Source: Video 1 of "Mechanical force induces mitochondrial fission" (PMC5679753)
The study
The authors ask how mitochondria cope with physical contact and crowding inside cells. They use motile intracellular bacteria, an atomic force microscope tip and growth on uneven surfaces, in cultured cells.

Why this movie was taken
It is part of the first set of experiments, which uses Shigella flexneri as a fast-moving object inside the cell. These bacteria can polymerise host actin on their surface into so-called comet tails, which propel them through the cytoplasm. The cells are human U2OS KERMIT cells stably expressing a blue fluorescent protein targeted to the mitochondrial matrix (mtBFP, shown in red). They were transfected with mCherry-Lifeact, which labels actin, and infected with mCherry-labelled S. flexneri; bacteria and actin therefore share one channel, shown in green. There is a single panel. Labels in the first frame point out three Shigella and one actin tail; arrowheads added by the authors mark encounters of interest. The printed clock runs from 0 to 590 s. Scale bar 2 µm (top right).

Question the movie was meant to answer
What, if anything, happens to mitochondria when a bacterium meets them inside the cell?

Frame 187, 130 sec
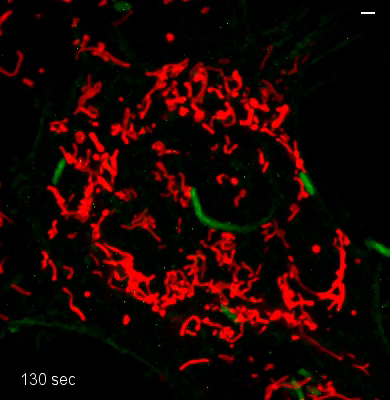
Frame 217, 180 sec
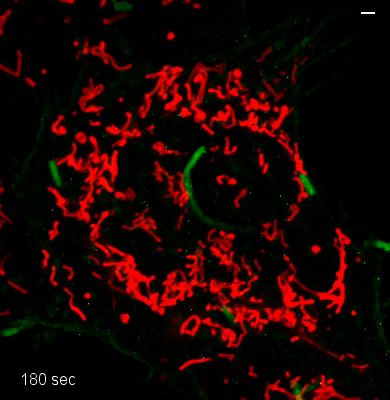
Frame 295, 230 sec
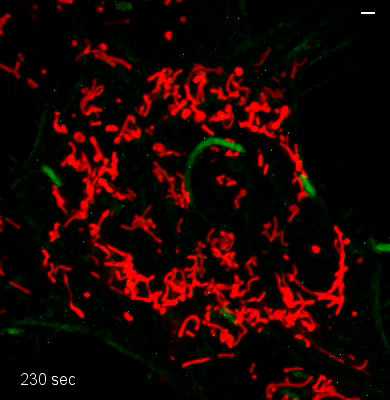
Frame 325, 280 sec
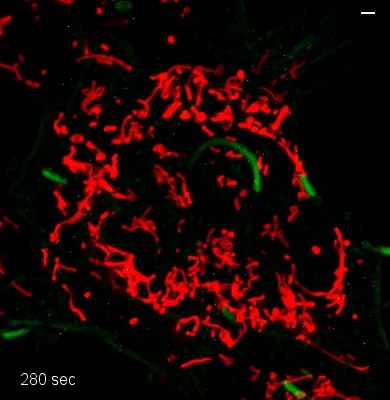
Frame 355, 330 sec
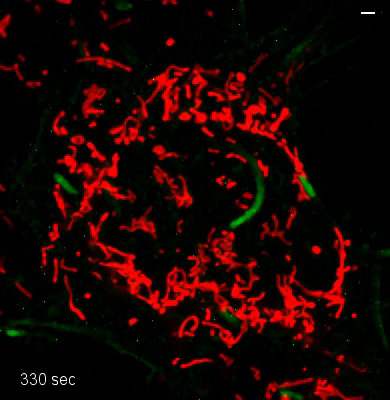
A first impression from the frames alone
The same clump survives a flank pass on loop one and separates when crossed on loop two: a built-in comparison of contact geometry. Seen: at 120-180 s Shigella slides along the clump's inner flank and the clump stays essentially whole. At 410-440 s its path on this side lies roughly 2 µm farther out by the scale bar, its pole goes through the clump, and the two sides lose matrix continuity. Speed is about the same both times. Inference: where and at what angle force is applied may matter more than contact, duration or speed. Alternatives are that the first pass weakened the clump, or that it was overlapping mitochondria merely pushed apart. The bridge that returns at 570-590 s keeps the second outcome uncertain.

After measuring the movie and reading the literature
Mitochondria parted by a bacterium come back together
A bacterium circling inside one cell brushed past a clump of mitochondria and, on its next lap, drove through it, opening a gap that closed about two and a half minutes later; this single pair of passes does not show that the angle of contact decides whether mitochondria divide.

The tests that could settle this finding, an outer-membrane marker, z-stacks and a set of encounters scored by angle, cannot be run on this recording. What follows rests on one clump passed twice.

A single Shigella circles inside the cell and meets the same dim clump on both laps. On lap one (120-180 s) it presses the inner flank and the clump stays together apart from a brief dip at 130-140 s. On lap two its track lies 0.6 to 3.1 um farther out at nearly the same speed. Its pole runs between the two sides, and the matrix link drops from 187 to 22 in ten seconds, then to 0-13 for about two minutes. The gap reaches 1.1 um at 470 s, narrows from 540 s and is closed at 580-590 s, when the movie ends. The first reader's description is right, including the caution about the returning bridge.

The lesson about contact geometry does not follow. The clump changed between laps: a cleft of 0.2-0.3 um was present at 0-30 s, before any contact, and closed by 40 s. Lap one did not cross the joint at all. An untouched clump gained a strong link with no bacterium nearby, so matrix images in one plane cannot tell touching from continuity. Other examples do not follow a simple rule: head-on hits at 20-40 and 510-520 s push tubules aside, Video 2 example 2 divides after lengthwise sliding, and Video 15 example 3 breaks beside a pressing bacterium.

The best reading is that the clump was parted or thinned and came together again, with no division demonstrated. The paper shows the crossing as Figure 1A box 3, in a movie about mitochondria being pushed aside. Its inset ends at +40 s. The paper also reports thinning followed by recovery, in 50 of 50 cases without DRP1, and Figure 5G shows matrix-free sections with intact outer membrane.

I considered whether the leftover actin tail holds the gap open. Here the gap narrows as the tail fades. In the only other event measured, Video 2 example 4, a faint link persists under the tail and is lost after it has faded. One of two events is no support for a general role, and the outer lobe's centroid hardly moves back. Actin loss followed by mitochondrial recovery is known in another setting (PMC5056443). What remains new is a small detail: the end of an encounter that the paper's figure cuts off.

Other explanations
1. Continuous mitochondrion thinned until matrix label vanished, then refilled (about 30%, part of the 70%). For: strong link at 420 s; in the paper's DRP1 knockout 50 of 50 constrictions recovered with mitochondria connected. Against: link near zero for about 120 s; no membrane marker.
2. Overlapping separate mitochondria pushed apart and back (about 40%, part of the 70%). For: pre-existing cleft, spontaneous bridging elsewhere. Against: strong link at 420 s.
3. True fission, then contact or fusion (about 25%). For: 13 of 23 wild-type constrictions divided, within one to five minutes. Against: authors label this event as making way.
4. Contact geometry controls division (under 5% as something shown here). n = 1 per geometry, fixed order, changed clump. In the paper's own marked examples tubules hit at 20-40 s and 510-520 s are pushed aside; at 210-230 s pieces end on both sides. Video 2 example 2 divides after lengthwise sliding; Video 15 example 3 shows breaks beside a bacterium pressing for minutes. These are hand-picked examples, not rates.
5. First pass weakened the clump: cannot be excluded; link had risen to 187 before loop two.
6. Focus, bleaching or splice: unlikely; field red stable. Local focus change not excluded.

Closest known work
Nearest: PMC5679753 (opened, source). Same event shown as mitochondria making way; constriction with or without division counted. New here: only the later closure of the gap and the earlier flank pass on the same clump, n = 1.
PMC5056443 (opened in passages): actin on mitochondria fragments them for about 3-5 min; after disassembly they re-fuse. Same: recovery after local actin loss. Differs: actin around mitochondria, many cells, no bacterium.
PMC10998583 (opened in passages): motor-driven tension pulls thin tubules that divide; cites Helle. Differs: controlled pulling; no angle test in the passages read.
PMC11920102 (opened in passages): lipid-driven constriction, network connected without Drp1. Differs: chemical trigger.
PMC4931556 (opening of abstract only): mitochondria and Shigella septin cages; not collision.

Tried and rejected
Positive control, Video 2 example 4 (marked fission), rerun on the grey panel without the green mask: link 145-148 before, 13-88 after the bacterium clears, 0 from frame 1231; tail near the joint is at 10-12 from frame 1153. So the measure finds a real loss. It replaces the first run, whose zeros at frames 1045-1081 came partly from masking.
Negative control, untouched clump: mostly 0 until about 280 s, then a link of 82-163 with no bacterium. The measure therefore cannot prove fusion or shared matrix.
Tail as wedge: not supported across events (1 of 2); green at the gap had already fallen to half by about 480-490 s while width stayed 0.95 um.
My first-draft statement that the outer lobe springs back: withdrawn, centroid moves only about 0.1 um in x.
Total red dip: weakened by a similar value at 360 s without contact.
Seed dependence: none. Whole-field focus or bleaching: rejected. Straight-line profiles missed the curved link. Searches for angle dependence found none, weak evidence as they match titles and abstracts.

